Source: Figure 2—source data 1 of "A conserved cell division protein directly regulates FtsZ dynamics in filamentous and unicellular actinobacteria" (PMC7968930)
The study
The authors study cell division in Streptomyces venezuelae, a filamentous, spore-forming soil bacterium. They ask what a previously uncharacterised protein, SepH, does in division, comparing wild type with a strain lacking the sepH gene.

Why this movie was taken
It is the wild-type reference (strain SS12), and the image series behind a kymograph of a hypha during sporulation-specific cell division. The strain carries an extra copy of ftsZ fused to the yellow fluorescent protein YPet, under the native ftsZ promoter. FtsZ is the tubulin-like protein that forms the bacterial division ring (Z-ring). Only fluorescence is shown, in grey; brighter means more FtsZ-YPet signal. Germinated spores grew in a microfluidic chamber at 30°C and were switched to spent medium before imaging. The selected hypha was computationally straightened, so it runs along the image. One frame every 10 min; the printed clock runs from 0 to 460 min. Scale bar 2 µm. The kymograph may use only part of this series.

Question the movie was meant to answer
Where along a wild-type hypha is FtsZ-YPet found, and how does its distribution and brightness change over time?

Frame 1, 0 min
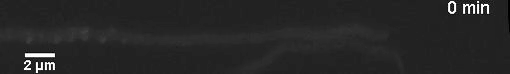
Streptomyces grows as long, multigenomic hyphae that extend at their tips and rarely complete a division. On sporulation, a hypha switches to dividing almost everywhere at once. In other work, the developmental regulators raise ftsZ expression, and FtsZ polymerises with GTP into short, membrane-tethered filaments. These filaments gather into a ladder of regularly spaced Z-rings, which direct septal wall synthesis between segregating chromosomes and cut the hypha into unigenomic spores. Streptomyces lacks the Min and nucleoid-occlusion systems that place rings in many other bacteria, so positive factors matter more. SepH is the candidate here, and this wild-type hypha sets the normal course of ring assembly.

At present the hypha has little FtsZ-YPet, and most of it is probably unassembled: a weak, even glow fills the cytoplasm out to the end of the filament, as it does in the neighbouring hypha alongside. One stretch, farther back from that end, differs. There FtsZ-YPet forms small, uneven foci, some near the hyphal edge, which are probably short polymers or early ring intermediates. They do not yet span the width as a regular ladder, so sporulation division has not visibly begun along most of the hypha. A single frame cannot show whether the foci move or persist.

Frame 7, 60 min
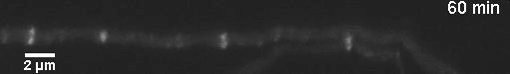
The hypha is still growing while it assembles a few isolated Z-rings. Its tip advances several micrometres in the first 20 min, then runs out of view. Wide spacing and continued growth suggest vegetative cross-wall formation, which compartmentalises hyphae without releasing cells, rather than sporulation.

By 10 min, the scattered foci are replaced by one ring spanning the hypha, brightest at both edges. FtsZ polymers probably coalesced or turned over into it. By 30 min it has narrowed into a very bright central focus, as expected if septal wall grows inward beneath it, though this channel cannot show the wall. It then dims but persists at the same place.

Assembly elsewhere is less settled: a ring one micrometre or two tipward vanishes by 30 min, and diffuse clusters precede two new rings, roughly 5 µm behind and 8 µm ahead of the first. The neighbour's FtsZ structure shifts away from its bend, so the ring at 60 min where the hyphae run together may belong to the neighbour.

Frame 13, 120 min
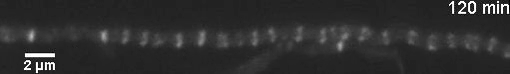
The hypha has now entered sporulation division: FtsZ-YPet assembles into a ladder, mostly 1–2 µm apart, along everything tipward of the first ring. Foci and partial rings appear from 70–80 min, clearest near the middle. They pass through broad, multi-banded clusters, probably filaments not yet bundled into one plane, and reach the far stretch by 100–120 min. More total signal fits developmental upregulation of *ftsZ*, though assembly also concentrates it.

The compartment between the first ring and the one behind it stays nearly empty. The rear ring condenses into a very bright focus at 70 min, then dims, as the first did. Both probably mark cross-walls, so the first apparently bounds the sporulating compartment.

The ring 8 µm ahead, which I grouped with these, probably joins the ladder instead. Ladder structures shift tipward, farther with distance from the fixed first ring, suggesting lengthening or straightening. The presumed neighbour's ring moves oppositely and shrinks to a focus, supporting that assignment.

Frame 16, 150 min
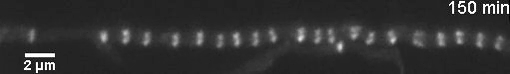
The sporulating compartment is now turning loose FtsZ clusters into mature Z-rings and fixing their positions. By 130 min a broad cluster in the rear half has resolved into two rings. By 140 min the crowded stretch beside the neighbour's focus has yielded two more, although a wide, uneven structure persists just ahead of them. FtsZ filaments are probably being bundled and aligned into one plane, the kind of step a positive regulator such as SepH could assist.

The tipward drift slows and has nearly stopped by 140–150 min, as expected if the hypha has stopped lengthening; in other S. venezuelae hyphae, Z-rings become visible as extension stops [PMC4852455]. Spacing is now about 1–2 µm; one minor focus in a wider gap fades without becoming a ring.

Many ladder rings brighten by roughly 40% between 140 and 150 min. The hypha's total signal rises less, by about 16%, and the cytoplasm between rings stays about as dim as before. New FtsZ and tighter packing of loose filaments beside each ring probably both contribute; a drained soluble pool is not evident. The rear cross-wall ring dims meanwhile, arguing against a simple imaging change. Most ladder rings still show paired edge spots, so clear constriction is not yet visible.

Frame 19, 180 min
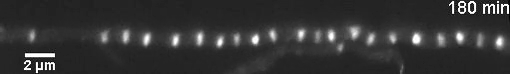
The sporulating compartment has its full visible set of division sites, and many Z-rings now appear to be starting to constrict. No ring is added, lost or clearly shifted. From 160 min, paired edge spots merge into single, shorter, brighter foci at one site after another, as expected if FtsZ is drawn inward ahead of the growing septum. The septal wall is unlabelled, and blur could also merge the spots of a slightly smaller ring.

Each site keeps its own timing. One broad cluster in the tipward half is still loose at 160 min, narrows to a two-spotted ring at 170 min and becomes a very bright focus by 180 min. Bundling and compaction can thus take about 20 min. The ring just behind it peaks at 170 min, then dims, resembling the cross-wall rings; it may be releasing FtsZ, though one frame is weak evidence. The wide structure nearest the neighbour's focus remains unresolved, while that focus fades.

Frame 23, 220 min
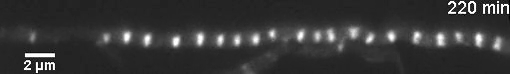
The sporulating compartment is holding its ladder in place while FtsZ within each site keeps rearranging. No ladder ring is clearly gained or lost, and spacing barely changes, so division sites look committed even though their polymers are not static. Total FtsZ-YPet is still rising, by about 15% since 180 min, and so is the weak signal between rings.

Near the tipward end, the very bright focus that compacted by 180 min loosens into a dimmer, two-spotted ring by 200 min. Another bright ring fades by about a fifth by 220 min, while the rings on either side of it brighten. Because neighbours change in opposite directions, uniform bleaching or focus drift cannot explain this. FtsZ is probably exchanging with a shared soluble pool, through GTP-driven turnover, although local tilt could contribute.

This qualifies my 180 min reading: a single compact focus can partly reopen, and the ring I thought was releasing FtsZ has brightened again. Across the ladder, however, rings stay narrower, about 0.7 µm across the hypha against about 0.95 µm at 140 min, so partial constriction still fits; a ring filling in toward a disc would look similar. The rear cross-wall ring keeps dimming, as expected late in its division. The wide structure beside the neighbour's persistent focus still has not resolved into a narrow ring.

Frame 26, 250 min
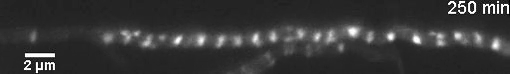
The sporulating compartment is beginning to take its Z-rings apart, with each site on its own schedule. Two bright rings near its rear stay compact through 240 min, then break by 250 min into dimmer, irregular foci scattered up to about 1 µm from the old ring planes. Smaller satellites appear beside other rings from 240 min, and the cytoplasm between some sites brightens. FtsZ bundles are probably losing their alignment and shedding filaments as septation advances. Without a wall marker, completed septa cannot be distinguished from unusually strong remodelling, and these rings could re-form. Rings nearby remain compact and the rear cross-wall ring barely changes, so defocus is an unlikely cause.

The neighbouring hypha does the opposite: from 230 min its diffuse FtsZ gathers into transverse clusters beside its persistent focus. It is probably starting its own ladder about two hours later, which suggests that each hypha times its own commitment even in shared medium.

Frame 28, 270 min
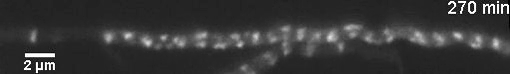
The sporulating compartment is loosening its Z-rings along most of its length. Between 250 and 270 min, FtsZ-YPet in many formerly compact rings breaks into dimmer clusters of small foci. Gaps between sites fill with weak signal, and one very bright focus beyond the hyphal crossing spreads into a patch along the hyphal edge. Septation has probably weakened the forces that hold FtsZ in one plane, releasing filaments and subunits into the future spore compartments. The missing wall marker still leaves septum closure unproven, but the sharp, steady rear cross-wall ring argues against general defocus.

Loosening is not one-way. The two sites that broke first regain compact foci by 270 min, and the first ring spreads and fades at 260 min, then recondenses. My 250 min reading of disassembly was therefore premature for those two sites; FtsZ there can still reassemble.

The neighbour's transverse clusters meanwhile brighten in place. The one at the crossing narrows, but the next broadens again by 270 min, so its later, independent ladder is gathering FtsZ without yet having tight rings.

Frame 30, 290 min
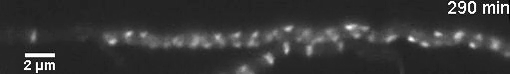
The sporulating compartment is losing its ladder order while much of its FtsZ stays assembled. From 270 to 280 min most remaining rings break into small foci, and by 290 min the rear half is a nearly continuous, mottled band with little dark space between sites. Total FtsZ-YPet is still within about 15% of its maximum, so ladder loss is mainly redistribution, not removal of the protein. Bright foci still appear, but many sit at one hyphal edge instead of spanning the width, including several new ones near the tipward end. FtsZ is probably leaving the rings as short filaments or clusters that still form and break up inside the prospective spores. The recovery I noted at the two first-breaking sites was brief: both split again by 280 min.

The neighbour completes the opposite step. Four broad clusters narrow into brighter transverse Z-rings by 290 min. With the older persistent focus at their far end, they form a row about 1.2–2.1 µm apart. Beyond that focus the neighbour stays dim, so the focus, formed before this ladder, probably marks a cross-wall bounding its sporulating compartment, as the first ring seems to here. That contrast, with the steady rear cross-wall ring, makes defocus an unlikely cause and points to separate division programmes in each hypha.

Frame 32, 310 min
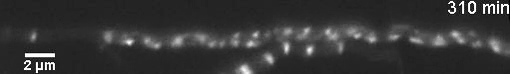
The sporulating compartment keeps rearranging FtsZ without rebuilding its ladder. By 300 min many edge foci have softened into diffuse patches, including the very bright one just beyond the hyphal crossing. By 310 min foci have sharpened again, often in new places: a slanting bar near the crossing becomes two spots, and a bright focus forms just tipward of the first ring's site. FtsZ is probably still assembling into short polymers that fall apart within one 10 min interval, no longer held in a shared plane. Darker gaps now separate some patches in the rear half. Closed septa could confine FtsZ to individual prespores, but uneven clustering would look the same.

The neighbour's Z-rings instead hold their positions. Two near the crossing become compact and bright by 300 min, and the one farthest from the crossing brightens by 310 min. Stable placement here, beside constant reshuffling, suggests that ring anchoring or alignment, rather than the ability to polymerise, is what the older compartment has lost.

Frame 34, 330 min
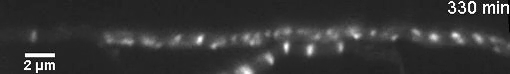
The sporulating compartment is still reshuffling FtsZ, but some of it now gathers into compact clusters that last. In the rear half, a diffuse patch condenses by 320 min into a bright focus, which stays put and sharpens by 330 min. Toward the tip, one bright slanting cluster persists throughout, and by 330 min it belongs to a row of about four foci 1.2–1.6 µm apart. My 310 min suggestion that polymers fall apart within one interval was therefore too general.

That spacing resembles the old ladder. FtsZ may be re-forming at former division sites, or each prospective spore may hold its own cluster; without wall or membrane labels these cannot be told apart. Recovery is not general: the farthest tipward cluster spreads, then splits into two weaker foci, and the stretch above the neighbour becomes dimmer and more granular.

The neighbour's Z-rings stay in place, compact and bright, consistent with an earlier stage of its own division. The rear cross-wall ring also persists, only faintly.

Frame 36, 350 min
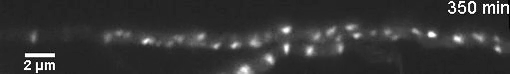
The sporulating compartment is condensing more of its FtsZ into separate compact clusters, while diffuse signal between many of them falls. By 340 min the rear half has a series of slanting foci. By 350 min three of them, just short of the crossing, form a row about 1.2 µm apart, and a slanting patch opposite a neighbour's ring has collapsed into a bright edge focus. Tipward, two clusters persist and tighten. Total FtsZ-YPet in this compartment is now down to about two thirds of its maximum while the neighbour's still rises, so FtsZ is probably being lost or no longer made here, though bleaching may contribute.

Most clusters sit at one edge rather than spanning the hypha, so they are probably local FtsZ bundles within prospective spores, or remnants beside septa, rather than rebuilt Z-rings. Confinement by closed septa would explain the darker gaps, but remains unproven. Clustering is still reversible: the rear focus I described as lasting dims by 340 min and becomes a patch toward the opposite edge by 350 min.

The neighbour's rings hold position. The one at its far end, beyond the crossing, blurs at 340 min as weak signal appears between it and the next, but is bright again by 350 min.

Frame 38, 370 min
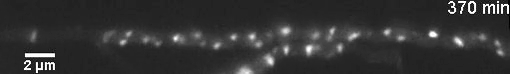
The sporulating compartment keeps its FtsZ in separate compact clusters, and several stay put along the hypha while shifting across it. In the row of three just behind the crossing, the middle cluster lies at one edge at 350 min and just past the midline at 360 min, about 0.6 µm away, then stays there at 370 min; its lengthwise movement is under 0.2 µm. Its tipward neighbour broadens, then resolves into two small foci. FtsZ is probably dissolving and reassembling on the membrane within one prospective spore. Closed septa would explain this limit, although frames 10 min apart cannot track individual clusters with certainty.

Stability varies by site: two bright tipward foci persist throughout, a weaker one just behind them disappears by 370 min, and in the rear half one focus fades while another brightens about 2 µm tipward. The first ring's site remains a diffuse patch.

The neighbour's rings still hold position and change little in brightness. Weak signal lingers between its two rings beyond the crossing, consistent with early loosening there.

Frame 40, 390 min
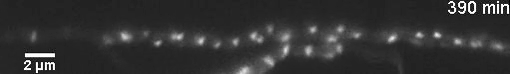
The sporulating compartment now holds FtsZ in roughly one main cluster per spore length, although the polymers keep rearranging. Tipward of the crossing, two foci merge into a broad patch by 380 min and condense into one by 390 min. With a focus that appears at 380 min and the tipmost pair's consolidation, they complete a row 1.2–1.8 µm apart. A rear pair likewise spreads, then gathers into one bright focus. FtsZ is probably coalescing within individual prespores, perhaps confined by closed septa, although the row could also reflect old septal sites.

Not every site simplifies: near the crossing, a slanting bar splits into two foci that remain apart at 390 min. The two bright tipward foci I followed persist but dim by 390 min, so compaction there is not permanent.

The neighbour's end ring, beyond the crossing, loosens at 380 min beside a diffuse patch and only partly recovers, while the next ring dims. This strengthens the case for early loosening there, while its rings behind the crossing stay compact. The faint rear cross-wall ring barely changes.

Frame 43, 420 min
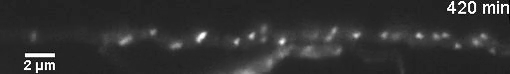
The neighbouring hypha is now dismantling its Z-ring ladder, while the older compartment keeps reshuffling compact FtsZ clusters. The neighbour's two rings beyond the crossing spread into a mottled band by 400 min, and the rest follow by 410-420 min. This confirms the early loosening I suspected. Sharp foci persist in the older hypha in the same frames, so defocus is unlikely. The neighbour's ladder lasted roughly 110 min after its rings sharpened, similar to the older compartment's, which suggests a shared programme started at different times.

In the older compartment, one rear-half cluster splits at 400 min. Its outer focus brightens, and by 420 min the pair has joined into a very bright slanting bar, probably through local FtsZ recruitment and bundling. Elsewhere clusters disperse: one above the neighbour fades to a haze, and the tipmost row fragments into smaller foci. Even so, the count stays near twenty resolved FtsZ clusters, about as many as the old ladder had rings, so individual clusters turn over while roughly one per spore length remains on average. Septum closure remains unseen.

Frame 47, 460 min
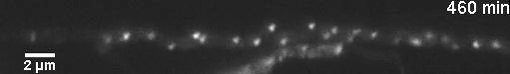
The older compartment ends the movie with FtsZ still assembled, as small separate clusters rather than a ladder. Its total FtsZ-YPet is about 40% of the maximum, so much of the protein has probably been degraded or not replaced, with bleaching a possible contributor; the neighbour, in the same field, keeps nearly 90% of its own. Many clusters look hazy at 430-440 min, but the rear cross-wall ring blurs and recovers with them, so focus probably explains part of that dispersal. By 450 min compact foci are back, and three near the crossing hold position to 460 min. Above the neighbour, the haze resolves into several foci, one very bright at the outer edge. The very bright slanting bar instead opens into two dimmer foci that stay together, so bundling there was temporary.

Spacing of roughly 1-1.5 µm in several stretches suggests about one cluster per prospective spore. FtsZ is probably still polymerising locally without the alignment that built rings, although closed septa remain unseen.

The neighbour's ladder does not return: its FtsZ stays a mottled band with a bright focus at the far end, confirming disassembly independently of the blur.

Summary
Streptomyces hyphae grow as long shared compartments, then convert to spores when FtsZ polymerises into many Z-rings that guide septum synthesis. This hypha began with weak, mostly diffuse FtsZ-YPet and a few foci (0 min). It built isolated rings at 10-60 min, at first while its tip was seen advancing, probably for cross-walls; the first and the rear one appear to bound an almost empty compartment.

From 70-120 min, FtsZ gathered into loose clusters tipward of the first ring. By 150-180 min these had mostly compacted into a ladder of bright rings 1-2 µm apart, as their tipward drift stopped. Across the hypha they narrowed from about 0.95 to 0.7 µm and stayed narrow, consistent with partial constriction. Positions then held while individual rings brightened, dimmed and partly reopened, suggesting subunit exchange. Rings loosened from about 240 min, and ladder order was largely lost by 290 min, at first with little loss of total FtsZ-YPet. FtsZ then kept forming short-lived clusters, often near one edge, through 460 min, while its total fell to about 40% of maximum. A neighbouring hypha ran a similar cycle about two hours later, behind its own early bounding ring. Septum closure was never visible.

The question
In this wild-type hypha, FtsZ-YPet is first weak and diffuse with a few foci (0 min), then in isolated rings (10-60 min). It next forms a regular ladder along the visible hypha tipward of the first ring (from 100-120 min, clearest at 150-220 min; 19 rings), while the compartment behind stays nearly empty. Individual rings brighten most sharply at 140-180 min, but total signal keeps rising to about 230-250 min. From 240-290 min rings break into scattered foci. These persist to 460 min while the total declines steadily.

The movie answers clearly for location and timing, and partly for brightness. The neighbour brightens while this compartment fades, so a failing lamp or general defocus cannot explain the decline, but bleaching and FtsZ loss are not separated. It shows one main hypha, and cannot show what SepH does without the mutant.

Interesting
1. FtsZ keeps clustering for almost three hours after the ladder breaks up, often at roughly one cluster per 1-1.5 µm. Prospective spores may retain polymerisation but lose ring alignment. In the study's companion wild-type movie, another hypha becomes a visibly constricted spore chain within about 40-80 min of its rings loosening, yet keeps FtsZ foci for hours. Elsewhere spores separated about 63 min after rings disappeared [PMC4852455]. Confinement by closed septa is therefore likely, but still a guess here. Membrane or cell-wall dye, faster imaging and photobleaching within single prespores would test it.

2. The neighbour builds its ladder about two hours later in the same medium, yet its sharpened ladder also lasts roughly 110 min. Commitment may be timed per hypha or compartment, with ring lifetime set by septation. The delay is clear. The lifetime rests on two hyphae here, but published wild-type rings last 84 ± 26 min [PMC4852455] or about 2 h [PMC8748795]. Many hyphae carrying a reporter for a sporulation regulator would test whether it sets the start.

3. The rear cross-wall ring dims but remains, faintly, to the end, outlasting the whole sporulation ladder, whereas the first ring disperses with the ladder. Cross-walls may close more slowly or keep FtsZ with different partners; the divisome protein SepX also appears more stable at vegetative septa [PMC8748795]. Persistence is clear; the cause is uncertain, and cross-wall identity is inferred. Wall labelling and imaging FtsZ partner proteins at both septum types, with and without sepH, would test this.

